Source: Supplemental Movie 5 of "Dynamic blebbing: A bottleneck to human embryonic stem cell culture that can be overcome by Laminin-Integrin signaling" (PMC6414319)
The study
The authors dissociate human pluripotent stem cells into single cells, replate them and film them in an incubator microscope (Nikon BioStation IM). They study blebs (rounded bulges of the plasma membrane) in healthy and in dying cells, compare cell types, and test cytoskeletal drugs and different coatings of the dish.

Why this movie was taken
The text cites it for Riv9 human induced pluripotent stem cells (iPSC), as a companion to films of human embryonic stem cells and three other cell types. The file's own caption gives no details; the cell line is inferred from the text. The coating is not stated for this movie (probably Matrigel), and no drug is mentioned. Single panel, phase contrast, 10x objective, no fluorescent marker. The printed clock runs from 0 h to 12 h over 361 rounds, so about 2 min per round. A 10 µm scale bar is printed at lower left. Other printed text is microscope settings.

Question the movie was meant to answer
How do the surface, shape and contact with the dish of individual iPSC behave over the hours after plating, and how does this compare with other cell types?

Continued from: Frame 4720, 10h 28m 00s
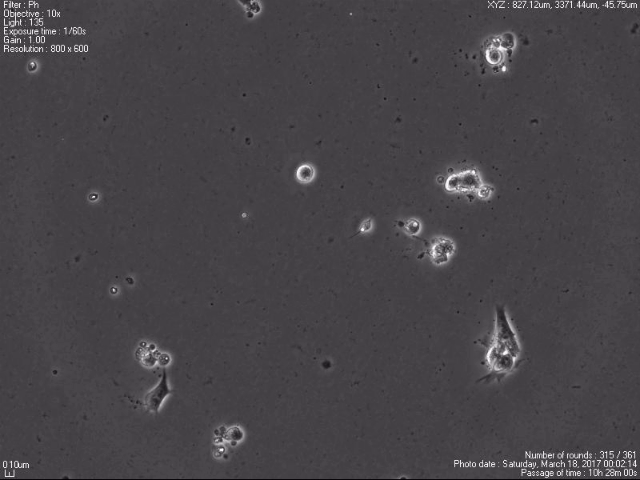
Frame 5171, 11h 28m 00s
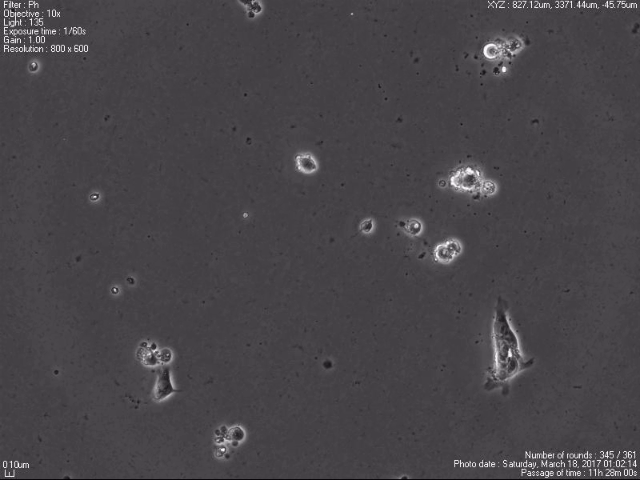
The first spread cell has divided, confirming that its rounding was mitotic. It was one smooth sphere until 10h 44m, but by 10h 48m two similar round daughters lay side by side. Equal size and lasting separation distinguish this from the central cell's shifting lobes. By 11h 04m one daughter was darker and probably re-spreading; a notch still separated the pair at 11h 12m, but 4 minutes later they formed one smooth, lens-shaped body, now an oval with small knobs. The daughters may have pressed together through E-cadherin, as iPSC do in colonies. A failed final cut is also possible: in other cells an uncut bridge can regress and leave one binucleate cell (PMC9730121).

The lower-right group has anchored more convincingly. Its thick lower body flattened progressively, and broad, dark flaps replaced the pointed processes there, probably actin-driven lamellae stabilised by new adhesions.

The central cell's body keeps blebbing but has probably lost its link to the upper lobe: since about 10h 40m the strand has ended in a fixed bead short of the body, which has moved on. The lobe itself hardly changes, as an inert fragment would. The small spindle has lost most of its process and become rounder, so its grip is probably weakening. The bottom cell stays static.

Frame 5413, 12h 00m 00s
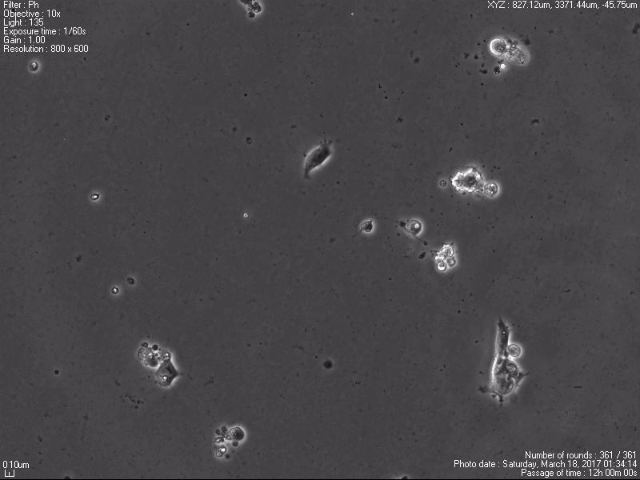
The divided cell's progeny have re-adhered and are spreading again inside one outline. After a brief knobby, blebbing phase at 11h 32m and rounding by 11h 40m, this body darkened and flattened within minutes, showed several points at 11h 52m and drew into a spindle by 12h. Integrin adhesions probably re-formed as mitotic cortical tension fell. From 11h 48m to 11h 56m a sharp step divided it into a dark, compact part and a paler, granular part. This could be the border between two joined daughters or simply uneven thickness in one cell, so failed cytokinesis remains possible.

The lower-right group keeps its grip but has reduced its broad lower flaps and narrowed its upper extension. A smooth side bulge, clear from about 11h 36m, has become a nearly separate sphere; such persistence suggests a stalled bleb or a rounded group member. The lower of the two lower-left cells has shortened and drawn itself up against the static bead cluster above it. Since that cluster is probably a dead cell, this is adhesion to a remnant rather than a new junction between living cells.

The central body still reshuffles its lobes, while the strand on its former upper lobe stays in place, ending in a bead short of the body. The bottom cell remains static. After 12 hours, anchoring has suppressed blebbing only partly, and few cells have anchored.

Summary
Dissociated iPSC lack neighbours and must re-establish grip while actomyosin squeezes their cortex. Cytoplasmic pressure probably drives blebs out where membrane and cortex separate, and rebuilt cortex retracts them. From 0h, most cells blebbed, and by 4–16 min bulges were being replaced or withdrawn. One smooth cell with a one-sided beaded cap tapered by 36 min, was flat by 2h 08m, and then repeatedly changed its points and axis. It rounded at about 10h 28m, divided by 10h 48m, and its progeny re-spread inside one outline by 12h. A lower-left cell flattened lastingly from about 5h 44m and finally drew up against a bead cluster beside it. The lower-right group blebbed for about 9 hours, moved bodily by more than its own diameter between about 5h 12m and 7h 12m, then anchored from 9h 28m. The central cell never flattened as a whole; it shed a small spindle around 7h and later left behind a rounded lobe whose strand no longer reached the body after about 10h 40m. Three cells probably died. The top-edge and upper lower-left cells were smooth spheres until 3h 24m and the bottom cell until 3h 52m; each then blebbed violently and ended as a nearly static bead cluster, by about 5h 20m, 6h 36m and 6h respectively.

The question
The movie answers this partly. Individual iPSC bleb for hours, and calm periods are often temporary: the lower-right group was smooth until 5h 08m, then bulged again by 5h 16m. Retraction between 0h and 16m shows that many bulges are reversible. Calm does not predict attachment, since three cells went from a smooth sphere to fragmentation. Spreading is rare and asynchronous: one cell is flat by 2h 08m, a second from about 5h 44m, and the lower-right group is anchored by 12h. Spread cells bleb less, but local knobs can persist. Death cannot be established without a marker, and pictures 4 minutes apart miss single bleb cycles. The few cells and unstated coating limit generality. The comparison with other cell types is not answered, because none appears here.

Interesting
1. The divided cell's daughters came to share one outline between 11h 12m and 11h 16m and re-spread by 12h. Division is well supported; whether they adhered tightly or fused after failed cytokinesis is unresolved, although a sharp light–dark step at 11h 48m to 11h 56m could be a border between them. Nuclear and membrane reporters would show one cell or two, and blocking E-cadherin would test adhesion.

2. The central cell released a small spindle that moved away on a thread, then stalled and rounded (6h 48m to 12h), and later left a rounded lobe behind. These could be nucleus-free fragments, the first pulled free by its own adhesions. I am moderately confident of separation, but not that they lack nuclei. DNA, membrane and actin labels would test this; laser-cutting the thread before it bows would test tension.

3. The first cell to spread blebbed mainly from one end and formed its broad base opposite. Cortical asymmetry might bias where adhesion begins, but this is one cell, so confidence is low. Imaging myosin, ezrin and paxillin in many cells, then activating Rho locally, would test whether bleb position predicts or directs attachment.

